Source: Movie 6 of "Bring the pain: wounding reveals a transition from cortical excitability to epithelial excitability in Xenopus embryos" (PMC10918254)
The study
The authors use a pulsed 440 nm laser to wound cells in the animal hemisphere of living Xenopus laevis embryos at different stages, and film calcium and F-actin by confocal microscopy.

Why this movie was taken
It looks at calcium in the epithelium of a late-stage gastrula. Embryos were injected with mRNA for the calcium sensor GCaMp6 (brighter when calcium rises). This is a processed difference movie, one greyscale panel: each frame is the recording minus the same recording 10 frames earlier. Bright therefore means calcium higher than 10 frames before; steady or falling calcium should look black, even where calcium is still high. Movie width is 250 µm (about 0.5 µm per pixel). The frame interval is not stated and no clock is printed. The number and positions of wounds are not stated. The sharp-edged horizontal band in the first frame is not explained and may be an imaging or subtraction artefact.

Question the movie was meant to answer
Where and when does calcium newly rise across the epithelium, and how do regions of rising calcium behave relative to one another?

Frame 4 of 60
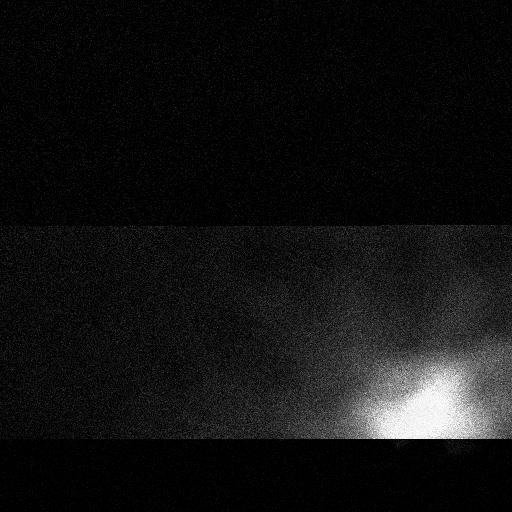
The animal-hemisphere epithelium of a late gastrula is a sheet of ectodermal cells, sealed by apical junctions and electrically and chemically coupled through gap junctions. In other work, these cells hold cytosolic calcium near 100 nM against millimolar calcium outside and large ER stores. A laser wound that breaches the plasma membrane lets calcium pour in. This triggers membrane resealing and recruits actin and myosin around the wound, and neighbours can join through gap junctions, released ATP acting on receptors, or IP3-driven store release. GCaMP6 reports those rises, and the subtraction leaves only tissue where calcium is higher than 10 frames earlier.

The epithelium shows no spreading calcium rise yet. Tissue outside the band is almost black, meaning its calcium is steady or falling, not necessarily low. One intense patch, about 50 µm across, lies within the band, but the same straight edge that ends the band cuts it off. No cell boundary would do that, so it is probably light from the laser pulse caught during part of one scan, and it probably marks the wound site. Two faint patches just past that edge, scanned immediately after the light ends, may be the first cells raising calcium.

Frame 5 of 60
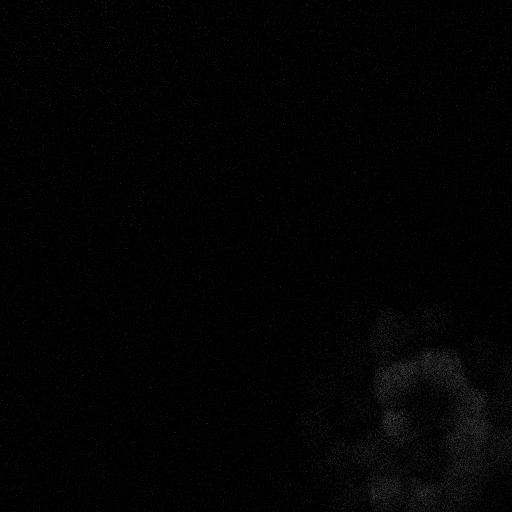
Cells around the laser site are now raising their calcium, the first clear response of the epithelium. The band and intense patch vanished within one frame, supporting laser light rather than GCaMP6 signal. In their place is a dim, uneven ring about 55 µm across, with fainter patches just beyond it. Faint signal just past the band's edge in the previous frame may have been its earliest trace.

The dark centre is informative: its comparison frame predates the flash, so sustained high calcium should still look bright there. The wounded core has probably lost working sensor, through bleaching or cytoplasm leaking out, while calcium enters damaged cells at the rim. The patchiness suggests that cells respond to different degrees. Gap junctions, released ATP or direct laser damage could each recruit the outer patches; one frame cannot distinguish them or show outward travel. The distant epithelium shows no new rise, so the response is still local.

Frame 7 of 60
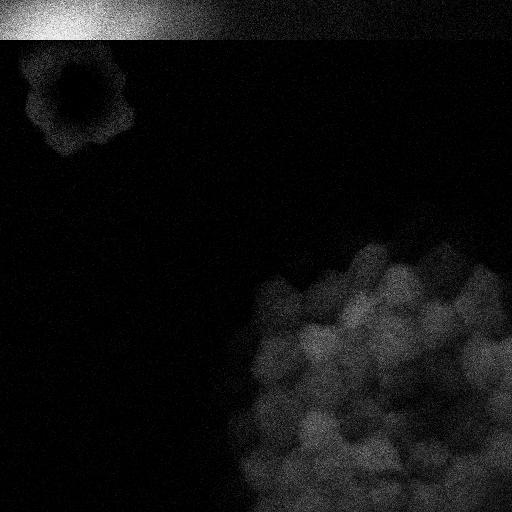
The epithelium is now passing calcium outward cell by cell from the first wound, while a second, separate rise begins about 230 µm away. Around the first wound, responding cells form a continuous patch reaching about 85 µm from the core, and its scalloped edge follows whole cells. Its front jumped about 40 µm in the first frame after the ring appeared, then gained about 16 µm in the next, too far for direct laser damage alone. In the Drosophila epidermis a laser wound's calcium wave travels through gap junctions (PMC3629559), and Xenopus embryonic epithelium responds to ATP released by lysed cells (PMC12516192); either could relay this one. Uneven brightness could reflect different calcium rises or unequal sensor loading. The comparison frame still predates this wound, so the patch shows all calcium gained, not just its front.

At the second site, flash light begins late in the previous scan and ends early in this one. The ring, about 50–60 µm across, is scanned directly after the light ends, so calcium enters or is released there almost at once. Its graded dark centre suits bleaching or sensor loss. About 100 µm of unresponsive tissue still separates the two regions.

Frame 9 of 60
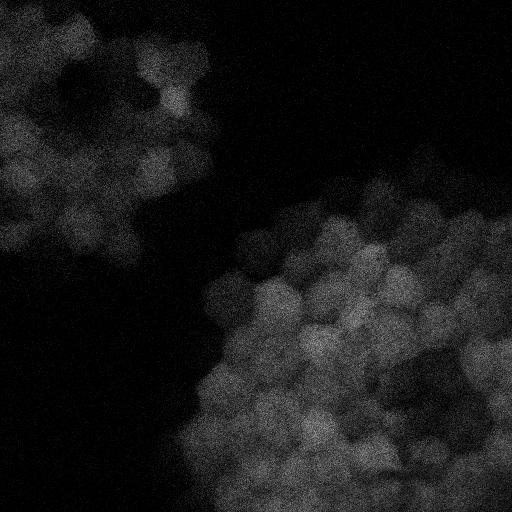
The epithelium now carries two independent calcium waves converging on the tissue between the wounds, and they have not met. The unresponsive gap has shrunk from about 100 to 35–40 µm, perhaps two cells. The first wave reaches about 115–120 µm from its core, gaining about 14–17 µm per frame after its initial 40 µm jump. The spread is therefore slowing with distance, and its squared radius grows roughly in proportion to time. A messenger diffusing from the wound would do that, so the front does not require each cell to regenerate the signal, although some IP3-driven release on the way is not excluded. Cells join dimly and brighten over the next frame or two, and those behind stay bright, so their calcium has not returned to baseline.

The second wound's ring has become a patch reaching 65–90 µm. Isolated cells about 50 µm out rose before some nearer neighbours, which filled in later. That order favours a signal able to bypass cells, such as released ATP, or uneven sensitivity. One nearer cell stays dark, so it may be unresponsive or poorly loaded with sensor. The side of the original ring facing the other wound has dimmed, suggesting calcium clearance or sensor loss.

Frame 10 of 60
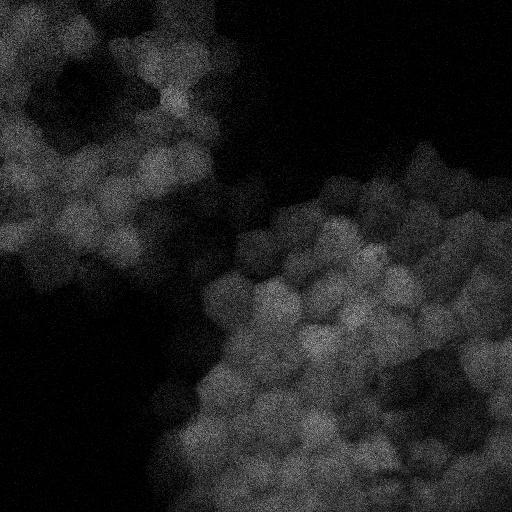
The two calcium waves are now making contact. The dark gap of about two cells between them has begun to fill with very dim cells, so the fronts nearly adjoin, though parts of the gap are still unresponsive. These bridging cells could have been recruited from either side or both, and none is unusually bright, so there is no sign yet that the two signals add. Elsewhere the first front gained only about 5–10 µm of new recruits, less than in any earlier frame, while the second still gained about 14 µm and its recently recruited cells brightened, as expected if each cell takes a frame or two to raise its calcium.

Around the second wound, the dim region looks wider, about 60 by 45 µm with an edge that follows cell outlines, mainly because its neighbours are brightening around it. The wounded cells' own signal has scarcely changed since the previous frame. Their earlier dimming, on the side facing the other wound, was therefore an early loss that has stopped rather than a spreading one. Beyond the core, one cell stays dark while tissue farther out responds, again suggesting uneven sensitivity or sensor loading.

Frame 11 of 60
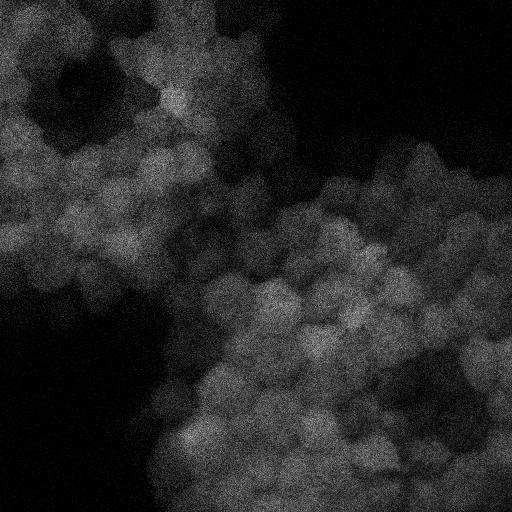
The two calcium waves have merged: raised-calcium tissue now runs continuously from one wound to the other, splitting the quiet epithelium into two pockets. Cells that were barely detectable in the gap have brightened, but they remain dimmer than cells behind either front, so there is still no sign that the signals add. One or two bridging cells lag behind their neighbours, consistent with the uneven sensitivity or sensor loading seen earlier.

Away from the junction, the second wave gains at least half a cell row and in places more. The first wave's free edges mostly brighten in place and advance only about 5 µm. Its steps have shortened from about 16 to 5 µm per frame since the second wound was made, as expected when a messenger is diluted with distance.

The second wound's cells stay dim within a fixed outline. Their signal is creeping up rather than falling, so the core looks darker only against its brightening neighbours. Whether the waves stop where they meet cannot yet be told, because cells already raised still look bright.

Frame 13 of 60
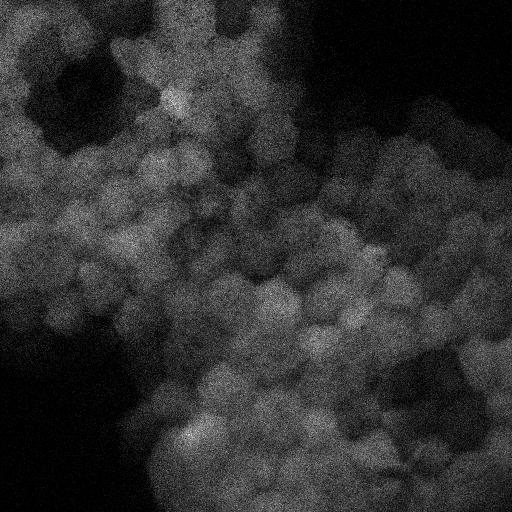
The epithelium is consolidating the merged calcium response while both waves still push into its two quiet pockets, more slowly than just after wounding. The free fronts gained between about 5 and 25 µm in two frames, depending on the edge, as expected if the relayed messenger is being diluted or degraded with distance.

New cells still join dimly, then brighten in place, so recruitment remains stepwise. Bridging cells have brightened toward their neighbours without exceeding them, again giving no sign of summation, and one stays dim although surrounded by responders. Along part of the first wave's edge, a smooth boundary has not moved while cells behind it brightened. Weaker coupling, insensitivity or poor sensor loading beyond it could explain that.

The second wound's core remains dark, with a cell-shaped border. The first core is only dim, holding roughly a third to a half of its neighbours' signal and gaining slowly, so those wounded cells still contain working sensor. The comparison frame still predates both wounds, so persistent brightness elsewhere means calcium has not recovered.

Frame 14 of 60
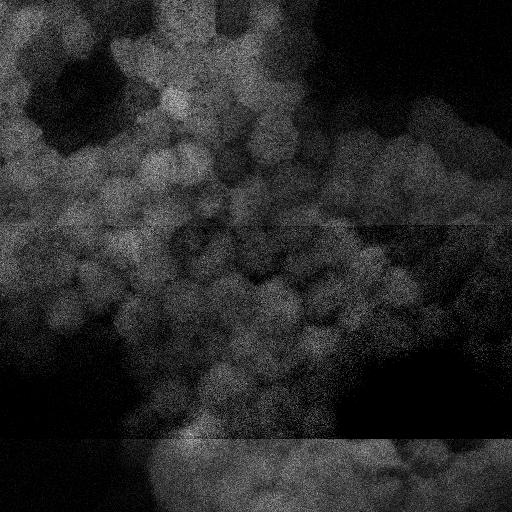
The epithelium keeps its merged calcium response, with both waves still creeping rather than surging. Outside the band, cells along the quiet pocket between the wounds that joined dimly last frame have mainly brightened in place, with only faint recruits beyond. That again fits a weakening relay with distance. The lagging bridging cell remains dim, and the second wound's core has kept its outline, so that depleted region is no longer growing noticeably.

The abrupt darkening around the first wound is not calcium recovery. The comparison frame is now the one containing that wound's laser flash, so its light is subtracted. The same straight edge truncates this dark patch, and tissue just beyond it stays bright, which strongly supports the earlier reading of the flash as light rather than GCaMP6 signal. Calcium under the band cannot be judged here. From the next frame, the reference contains wound-induced signal, so persistent calcium will increasingly cancel out.

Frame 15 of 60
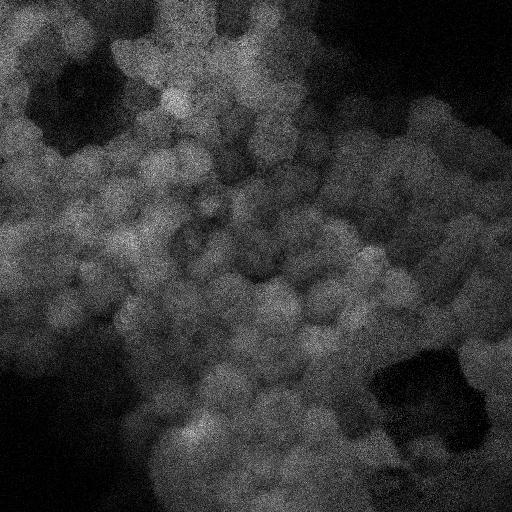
The epithelium is holding its raised calcium while weak recruitment pushes on into its quiet pockets. With the flash no longer in the comparison frame, responding cells around the first wound reappear right up to its core, confirming that their calcium had not collapsed in the previous frame. Because the comparison now falls just after that wound, they have more calcium than at that early moment: the response kept building after the initial injury.

The first core is about 55 by 50 µm, with a cell-shaped border, and its rim is darker than its middle. That is probably the early ring being subtracted: those cells are barely above their initial calcium rise, through sensor loss, clearance or a simple plateau.

In the pocket that the flash band had partly hidden, very dim cells now extend about 30 µm beyond the edge seen two frames ago. The other pocket's edge advances by less than a cell row. These recruits carry only a small fraction of the signal behind them, which fits a relay that still travels but is losing strength. The lagging bridging cell is still dim, and the second core keeps its outline.

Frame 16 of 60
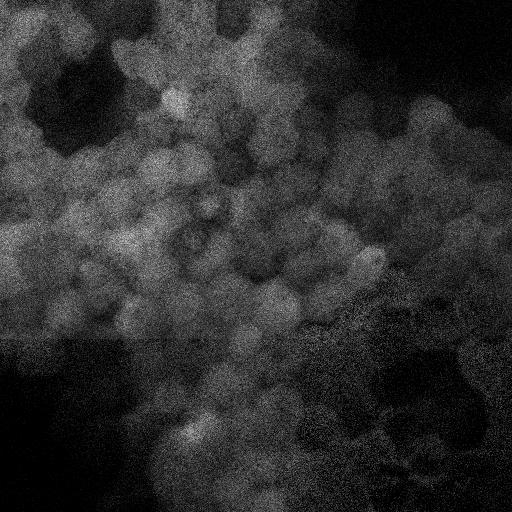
Cells nearest the first wound have stopped gaining calcium quickly, while the rest of the merged tissue is still well above its level 10 frames ago. A rounded, grainy zone reaching about 60–70 µm from that wound has dimmed, matching where the first front stood in the comparison frame. These cells had already made most of their rise by then, so a fast rise followed by a plateau explains the dimming without any calcium recovery. Coarse grain is expected where two bright signals nearly cancel.

A straight edge also crosses the tissue, with darkening below it. It marks the start of the second laser pulse in the comparison frame, whose light is now being subtracted, so calcium in the lower pocket cannot be judged here.

Around the second wound, cells stay bright up to an unchanged core, because their comparison frame still predates that injury. The lagging bridging cell remains dim. In the pocket clear of the flash, the dim edge creeps slightly farther and its recent recruits brighten, so weak recruitment continues.

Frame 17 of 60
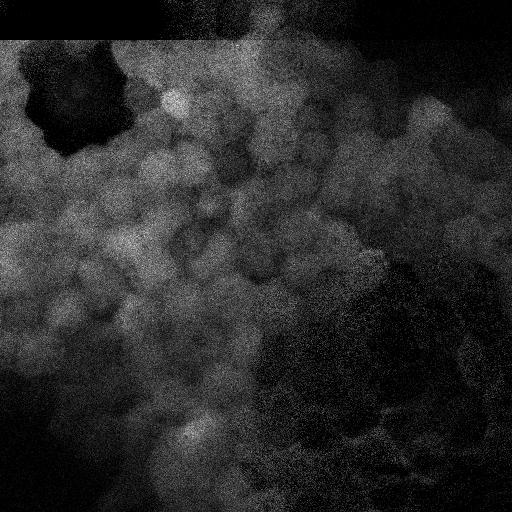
The first wave is now being cancelled by its own history: cells around the first wound have largely stopped gaining calcium, while tissue farther out is still above its level 10 frames ago. The grainy near-black zone has widened by roughly 10–20 µm, to about 65–80 µm from that wound, close to where the front stood in the comparison frame. This fits a fast rise followed by a sustained plateau, though some decline would also look black.

The end of the second flash now darkens the opposite margin of the scan. The second core, beside it, shows a darker rim than middle, as expected once its early calcium ring is subtracted.

The lower pocket, clear of flash light again, has many dim recruits that have brightened and reach about 15 µm farther than two frames ago. The other pocket's recruits also brighten, with little new ground gained. The relay is therefore weak but still advancing. The lagging bridging cell remains dim.

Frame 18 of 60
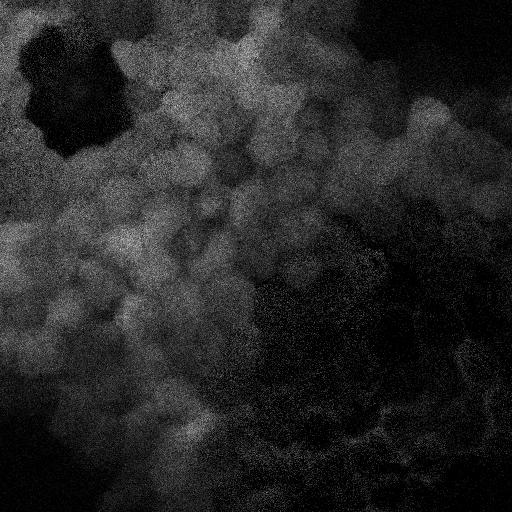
The epithelium is now holding the calcium it gained in the first wave rather than adding to it, and this settled zone is spreading outward. Its grainy near-black area has grown by roughly 15–25 µm, to about 95–110 µm from the first wound, close to where the front should have been 10 frames earlier. Cells therefore reach a plateau within that window, or have begun declining, in the order they were recruited. Thin lines persist inside the zone; slight tissue movement as the wound contracts could cause them, but that is a guess.

With the second flash no longer subtracted, cells bordering that wound are bright again up to its dark core, so their calcium has risen since the first moments after injury. Nearby tissue on one side is already grainier, and a bright cell about 50 µm out has dimmed, perhaps because its early rise is now subtracted.

The outer fronts barely moved, and the lagging bridging cell remains dim.

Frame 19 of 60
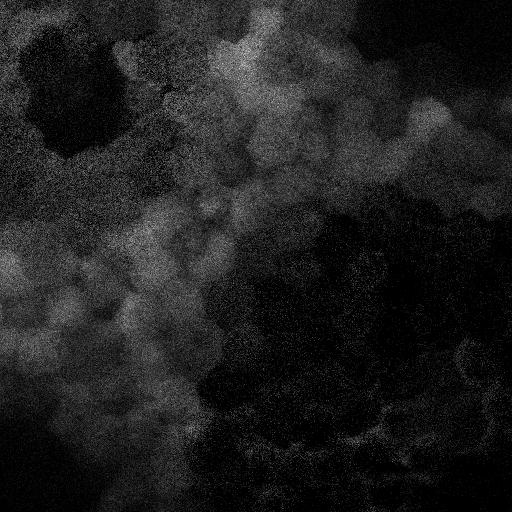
The epithelium is settling in the order it was recruited, now around both wounds. Cells within about 60–65 µm of the second core dim together to a coarse grain, including responders farther out that were bright a frame ago. Their gain has dropped to roughly half, because the comparison frame now contains the rise they had already begun. This fits a plateau following a quick rise, as in the first wave, and needs no calcium loss.

The first wave's settled zone also gained roughly one cell row (10–20 µm), reaching about 110–125 µm, close to that front's position 10 frames ago. Its scalloped edge, with a few distinctly dark cells, shows that settling proceeds cell by cell; those dark cells may already be losing calcium.

The brighter bridge of late-recruited cells between the zones is therefore narrowing from both sides, replaying the earlier convergence. The edges of the quiet pockets have barely moved since the previous frame, so there is little new recruitment.

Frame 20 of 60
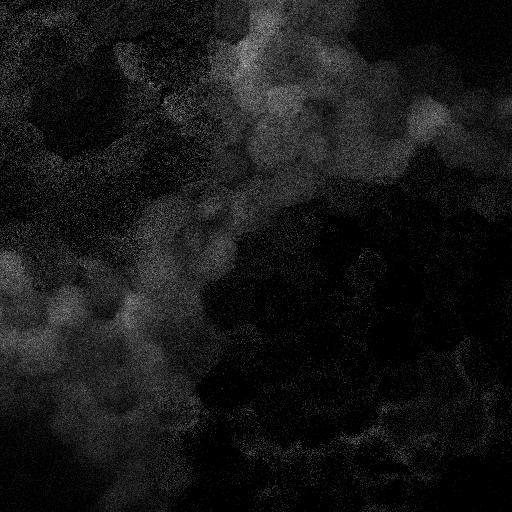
Cells around the first wound have begun to lose calcium, while those around the second are levelling off. Tissue within about 100 µm of the first core is now blacker than steady cells of that brightness should be, since random noise alone would leave more grain; this points to a real fall, as ER and plasma-membrane pumps would produce. In the companion movie of a single late-gastrula wound, calcium likewise falls after its peak.

Around the second wound, cells that still showed about half their gain a frame ago have dropped to sparse grain, out to roughly 70–85 µm, similar to where that front stood 10 frames earlier. A quick rise and plateau explains this. A few small groups near the core stay brighter, so they probably rose later or are still gaining. The core itself contrasts less with its surroundings because its low signal was already present in the comparison frame.

The still-brighter bridge narrows to about 40 µm, roughly replaying the gap just before the waves merged. At the outer edges, the only clear newcomer is a dim patch beyond one bright late cell.

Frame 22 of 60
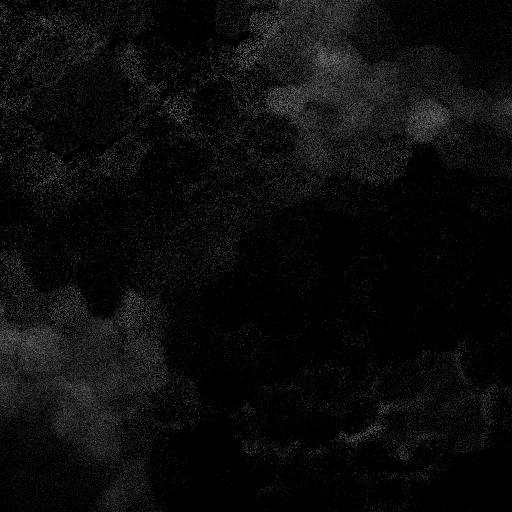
The bridging cells where the two calcium waves met have peaked and started down. The strip between the wounds faded along its whole length to near-black grain; adding its small remaining gain to its level in the comparison frame shows that it has lost roughly a quarter of the calcium signal it held about five frames ago. The two settled zones have joined, leaving two regions still above their earlier calcium, one beside each quiet pocket. Around the first wound the tissue is blacker still, so its calcium is clearly falling.

This bears on whether the waves stop where they meet. The comparison frame now follows their contact, yet no new band of rise enters either wave's territory, which favours mutual arrest over passage. A refractory state after excitation is a general property of excitable systems (PMC11184134); emptied stores or inactivated IP3 receptors could supply it here, but sensor saturation could hide a second rise.

In the flanks, late recruits still exceed their earlier level, including one distinct cell about 20 µm across. Recruitment is not quite finished: a dim patch beyond that cell has brightened, and the far corner of the other pocket is faintly rising.

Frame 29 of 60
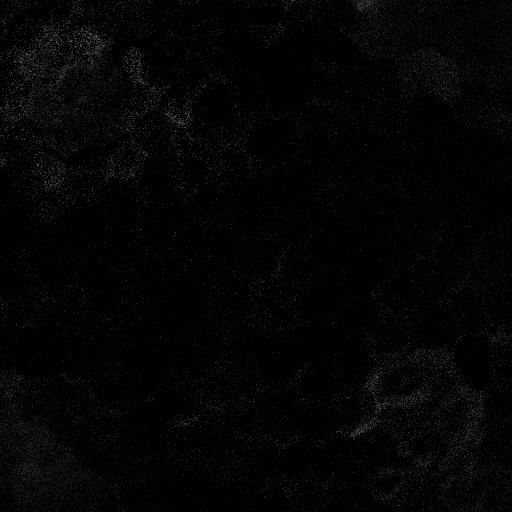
The epithelium is clearing calcium across nearly all of the merged territory. Tissue there is much blacker than steady tissue's own noise would leave it, first around the first wound, then through the bridge and around the second. The implied loss over 10 frames is a large share of the original gain, faster than a simple plateau allows. Pumping into the ER and out of the cell would do this, and the companion movie of a single wound shows the same decline after the peak.

The flanks follow in order: late recruits nearest the merged territory stopped gaining first and those beside the quiet pockets last, and the distinct 20 µm cell faded with its neighbours. Meanwhile a weak tail of the relay reached the far corner of one pocket, with about a tenth to a fifth of the earlier rise. No new band of rise crosses the merged territory, which further favours mutual arrest.

The wounds stand out because they are not falling. Part of the second wound's core gains weakly. Around the first, a ring about 55 µm across and a bright line persist over a core that is nearly steady; slight tissue movement along cell edges could produce them.

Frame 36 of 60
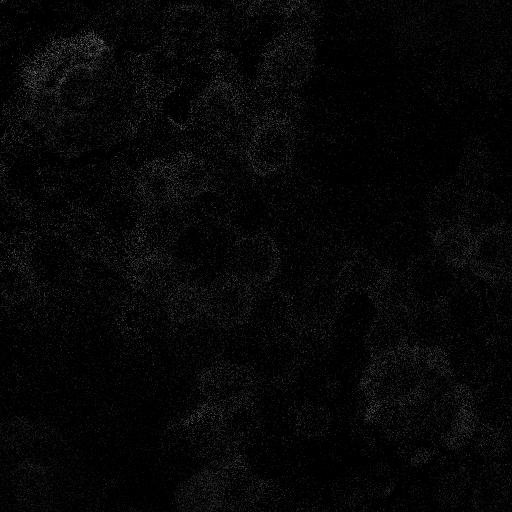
The epithelium's calcium fall has slowed almost to a stop, and a minority of cells are rising again, weakly and unevenly. Ordinary grain has returned over most of the merged territory, as expected for tissue that is now nearly steady. Against it, faint gains that began near the wounds appear in scattered cell-sized patches and rings across the former bridge. They cover only about a tenth of this tissue and are much smaller than the first rise. Renewed store release or entry could produce them, and tissue shifting or refocusing could contribute, especially to the rings.

No coherent bright front crosses the sheet, so mutual arrest of the original waves still stands, but lasting refractoriness is less likely if the patches are real. The quiet-pocket margins have faded, so recruitment there has nearly ended.

Around the first wound the broad ring persists while its bright line fades; the second keeps its strongest gain in a crescent along one rim. One small cell beside the second wound brightened, then went dark except at its edge, suggesting a brief local rise or movement.

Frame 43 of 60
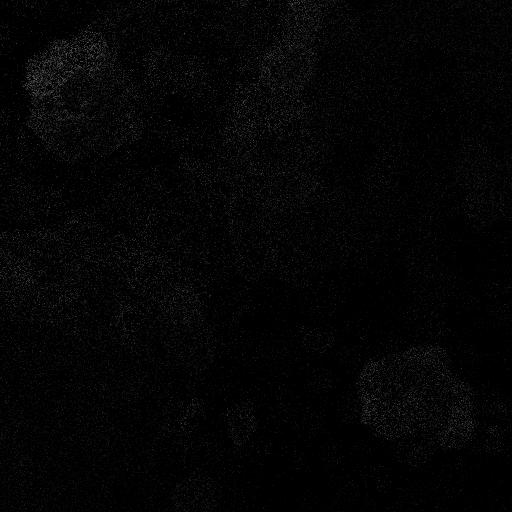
The epithelium is starting to lose calcium again, most clearly around the first wound, and its modest second rise is ending. Tissue surrounding that wound has become blacker than steady tissue should be, so cells that paused or gained slightly are clearing calcium once more. Across the rest of the merged territory, uneven patches and cell-sized rings persisted for a few frames, then faded into sparse grain. One round cell about 17 µm across brightened among them and faded later. A diffuse strip beside one quiet pocket still gains weakly, but no front crosses the sheet, so mutual arrest still stands.

Both wounds now appear as compact grainy patches about 55–65 µm across with cell-like edges, roughly matching the formerly depleted cores. Around the first wound this grain is no more than steady, still-raised signal would leave, so its cells are probably holding calcium while their neighbours fall. The second wound still truly gains along the crescent on one side, through continued calcium entry or returning sensor. Neither outline has clearly shrunk, and no gain spreads outward, so neither wound is launching another wave.

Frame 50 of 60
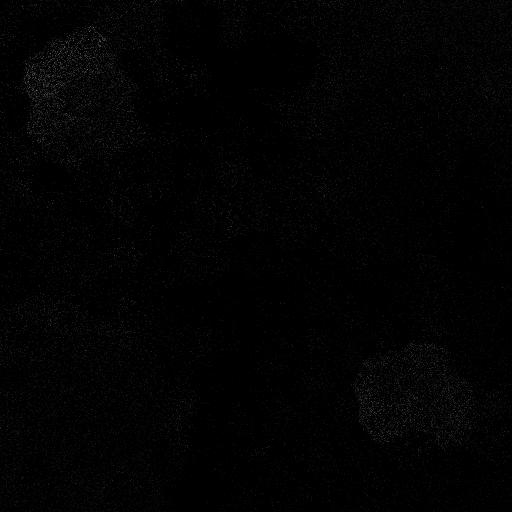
The epithelium is clearing calcium across the merged territory for a second time, while the wounded cells hold what they have. The scattered patches faded within a few frames, as did the diffuse strip beside one quiet pocket. The renewed fall began around the first wound, where it is now easing, and has moved into the tissue between the wounds and beside the second, where large areas are blacker than steady tissue's noise would leave them. Pumping into the ER and out of the cell would do this; focus drift alone would not obviously spread in that order.

Both wound patches remain visible chiefly because their signal is steady and still raised, which leaves more grain than the falling tissue around them. The crescent at the second wound has weakened to little or no measurable gain. In the companion movie of a single wound, the wounded cell likewise stayed bright long after its neighbours had recovered. A persistent leak through damaged membrane, or damaged pumps, could keep calcium high here. No gain spreads into neighbours, so these wounds are not launching another wave.

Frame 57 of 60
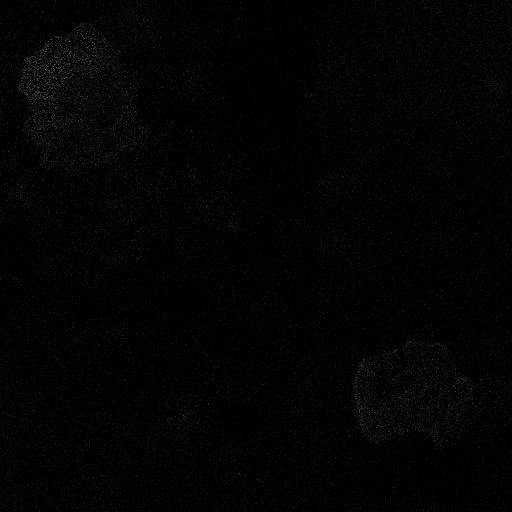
The surrounding epithelium is approaching a steady state, and the wounded cells still hold a raised GCaMP6 signal. Tissue between the wounds and beside the second has regained much of its ordinary grain, so the second calcium fall is dying away. Its last trace is a dark strip between the second wound and one quiet pocket.

Both wound patches stay about as grainy as before. Most of that grain is what steady, raised signal leaves after subtraction, so it is not good evidence that calcium or sensor is still climbing. A small gain may remain on one side of the second wound. The first is slightly stronger along its scalloped rim than inside, which a weak gain or a slight outward shift of its margin could produce.

Neither patch closes inward; the second has grown modestly, so these frames show no sign of wound contraction. Faint, scattered flickers elsewhere form no front, so nothing new challenges mutual arrest of the original waves.

